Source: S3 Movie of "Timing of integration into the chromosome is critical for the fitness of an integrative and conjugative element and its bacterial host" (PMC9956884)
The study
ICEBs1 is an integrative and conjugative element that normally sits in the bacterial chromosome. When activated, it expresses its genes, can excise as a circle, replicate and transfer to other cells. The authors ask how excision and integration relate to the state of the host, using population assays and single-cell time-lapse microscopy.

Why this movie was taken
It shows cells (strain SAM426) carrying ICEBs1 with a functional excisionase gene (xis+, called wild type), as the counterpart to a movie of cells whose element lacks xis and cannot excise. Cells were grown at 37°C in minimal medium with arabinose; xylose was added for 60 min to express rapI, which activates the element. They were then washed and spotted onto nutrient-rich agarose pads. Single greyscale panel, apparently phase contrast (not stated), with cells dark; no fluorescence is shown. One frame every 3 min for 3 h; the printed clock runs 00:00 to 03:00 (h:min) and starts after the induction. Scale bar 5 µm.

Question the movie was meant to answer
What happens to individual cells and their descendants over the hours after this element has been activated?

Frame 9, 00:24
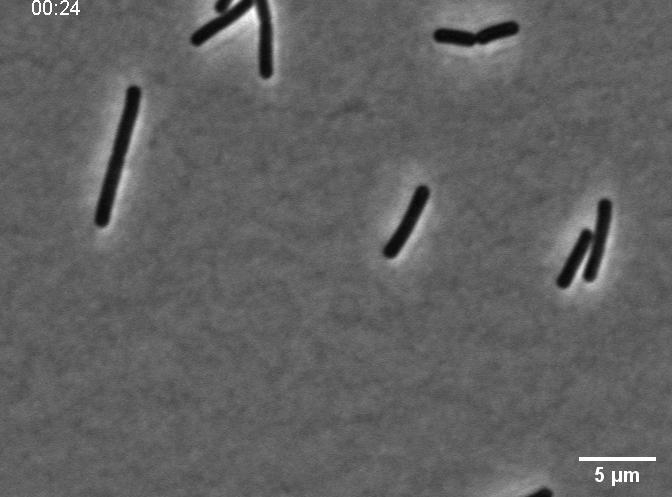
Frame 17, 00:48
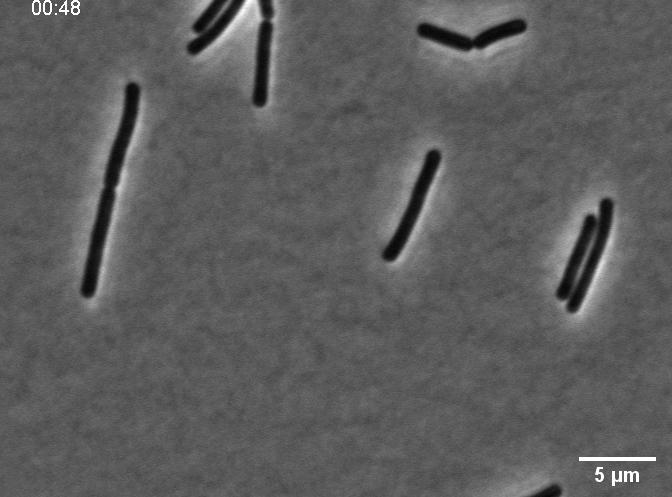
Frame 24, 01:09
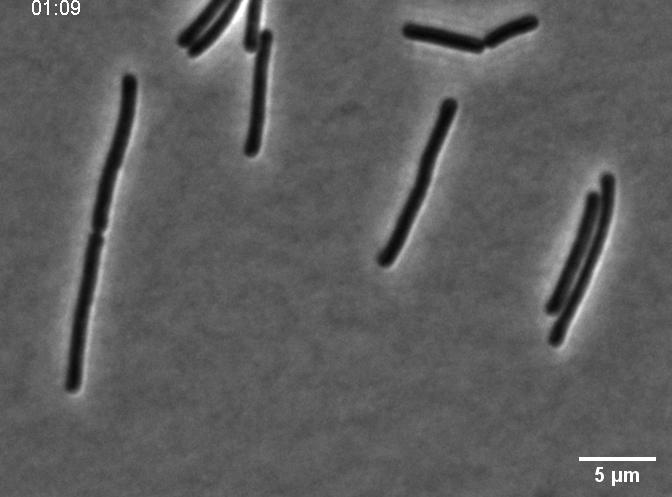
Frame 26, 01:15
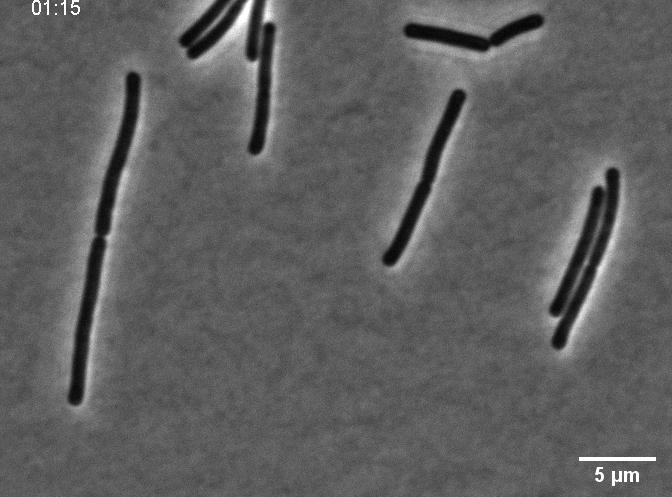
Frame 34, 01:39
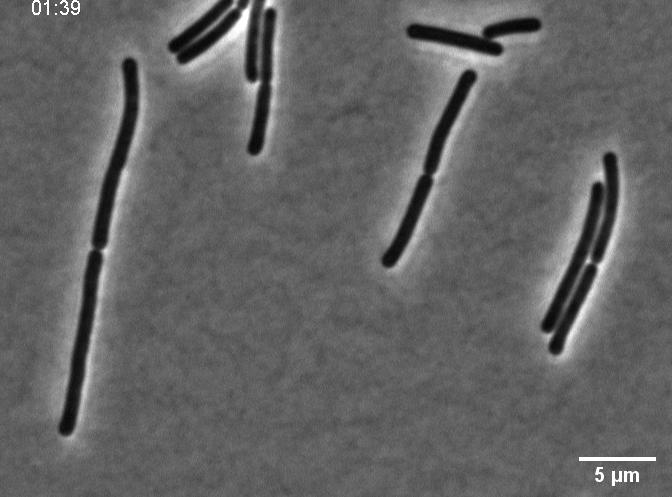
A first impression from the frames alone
One sister arrests well after birth, and the growing sister also passes through a slow cycle. Seen: the parent's notch is clear by about 00:12. Both sisters then lengthen, more slowly than other cells from 00:24 to 00:48. One stops near 3.7-4 µm and stays dark and intact to 03:00. The other keeps growing but does not divide until about 02:24, after which its daughters proliferate. The arrest therefore comes after more than half an hour of normal-looking elongation, and the parent's line may have been affected in a graded way. Inference: this fits dilution of a product one daughter can no longer make, such as after element loss, an incomplete chromosome or unrepaired damage, better than immediate killing. It also differs from the elongate-then-lyse outcome reported for xis-less cells. Element copy number, excision and DNA are not visible, and this is one cell.

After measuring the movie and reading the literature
One of two sister bacteria stops growing
In one movie of bacteria whose mobile DNA element had been switched on, one newborn sister cell grew for about half an hour and then stopped for the last two hours without bursting, while its sister kept growing and dividing; why it stopped cannot be told from this movie.

The cause of this arrest is untested: there is no DNA, SOS or element signal, and no uninduced movie. What is seen is one arrested cell, from 1 of 5 founders fully in view and about 1 of 10 of their daughters.

The stop is real. A cell already dividing when the movie begins gives two almost equal sisters by 00:12. Both grow at the same rate until about 00:36. The right sister then brakes gradually and stops at 00:54-01:00, having enlarged about 1.5-fold; the left one speeds up. The stopped cell does not grow, divide or burst for the remaining two hours. Cells measured by the same threshold keep growing.

Two parts of the original description need correcting. First, the growing sister is not clearly sick. It grows as fast as its neighbours at about 00:48-01:00, and its long interval before division overlaps a slowdown in all three comparison objects from 01:12 to 01:45. Against this, it is slower than all three during the slowdown, so a mild effect is not excluded. Second, the arrested cell does not simply stay dark: it becomes paler and apparently thinner between 01:51 and 02:15. Growing neighbours crowded in the same halo look similar, so I cannot tell death from optics.

It need not be a different fate from that of cells whose element cannot excise. In S2, both sisters of one early pair brake at a similar time and area, stand intact for about 20 min, then lyse. A remnant stays intact to the end, and S6 shows activated cells that stop and persist, as the authors mention. Against the comparison, the standstill here is far longer, only one sister stops, and other S2 cells elongate much further before lysis.

The paper gives an ordinary context. With the excisable element, 5% of 246 cells lyse, 7% have asymmetric nucleoids and a few are anucleate or cut by a septum; 10-20% express an SOS reporter at 90-120 min. I infer, at about even odds, that one daughter received damaged or incomplete DNA. Background arrest is the main rival. Simple loss of the element is unlikely, because ICEBs1-free cells are viable and replication-defective elements are lost while cells go on dividing. Growth arrest by conjugative elements is known for Tn916 and ICEclc.

The paper does not score an intact arrested xis+ daughter. That is a small gap, resting on one cell: a new instance of a known kind, of low interest.

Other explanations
1. Background arrest or death unrelated to ICEBs1 (handling, light, spontaneous damage, a competence-like state): about 0.38. For: 1 cell; about 4-6% of xis+ cells already SOS-positive at 0-60 min (Fig 4B). Against: nothing decisive; no uninduced movie.
2. Loss of the element from one daughter, with dilution of a product it can no longer make (the reader's first form): about 0.05. Against: ICEBs1-free B. subtilis is viable and used as competitor; a non-replicating element is lost after excision while cells continue to divide, and cells that lost mini-ICEBs1 make colonies. A transient effect just after activation is not excluded.
3. Dedicated arrest of transfer-competent cells as in ICEclc, or conjugation-machinery toxicity as in Tn916: about 0.05. Against: no such ICEBs1 program found in my searches; about 9 of 10 daughters here keep growing.
4. Imaging artefact: about 0.02 for the arrest itself; for the late thinning and paling it cannot be excluded.
For the growing sister's slow cycle: shared slowdown of the field, perhaps medium or pad conditions (cause inferred), about 0.7; against it, the sister is slower than 3 of 3 peers during that slowdown.

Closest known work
Nearest opened: PMC9956884 (source): minority damage and SOS in xis+ cells, and intact non-lysing activated xis-less cells. Left as new: only that 1 xis+ daughter arrests intact for about 2 h beside a proliferating sister.
PMC9632896 (opened): activated Tn916 stops growth and division and kills B. subtilis (91% of 34 activated cells dye-positive), scored per cell or its daughters; other element, and arrest is the majority fate.
PMC6812849 (opened): ICEclc ParA-Shi gradually slow and stop elongation in later offspring; a dedicated Pseudomonas program.
PMC4595007 (opened): element loss from dividing cells after excision without replication; speaks against lethal loss.
PMC8032392 (opened): ICEBs1-free cells are viable competitors; authors suspect a replication cost.
Not opened, abstracts or openings only: PMC7547420, PMC9286271 and PMC6561031.

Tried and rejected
Visible death at 01:51-02:15: thinning, paling and 6% shortening are present, but neighbours in the halo look as thin and pale, so not claimed. Length before frame 38 could not be taken end to end because the sisters merge at that threshold, and the ridge length fails for the same reason; area was used. Watershed of the touching right pair failed, so only its merged area is used; single and Vpair traces from frame 37 are invalid because they merge. A graded lineage effect: not shown, though the growing sister is slower than peers during the shared slowdown. S6 frames are mostly triplicates of single time points, so no rates were taken.

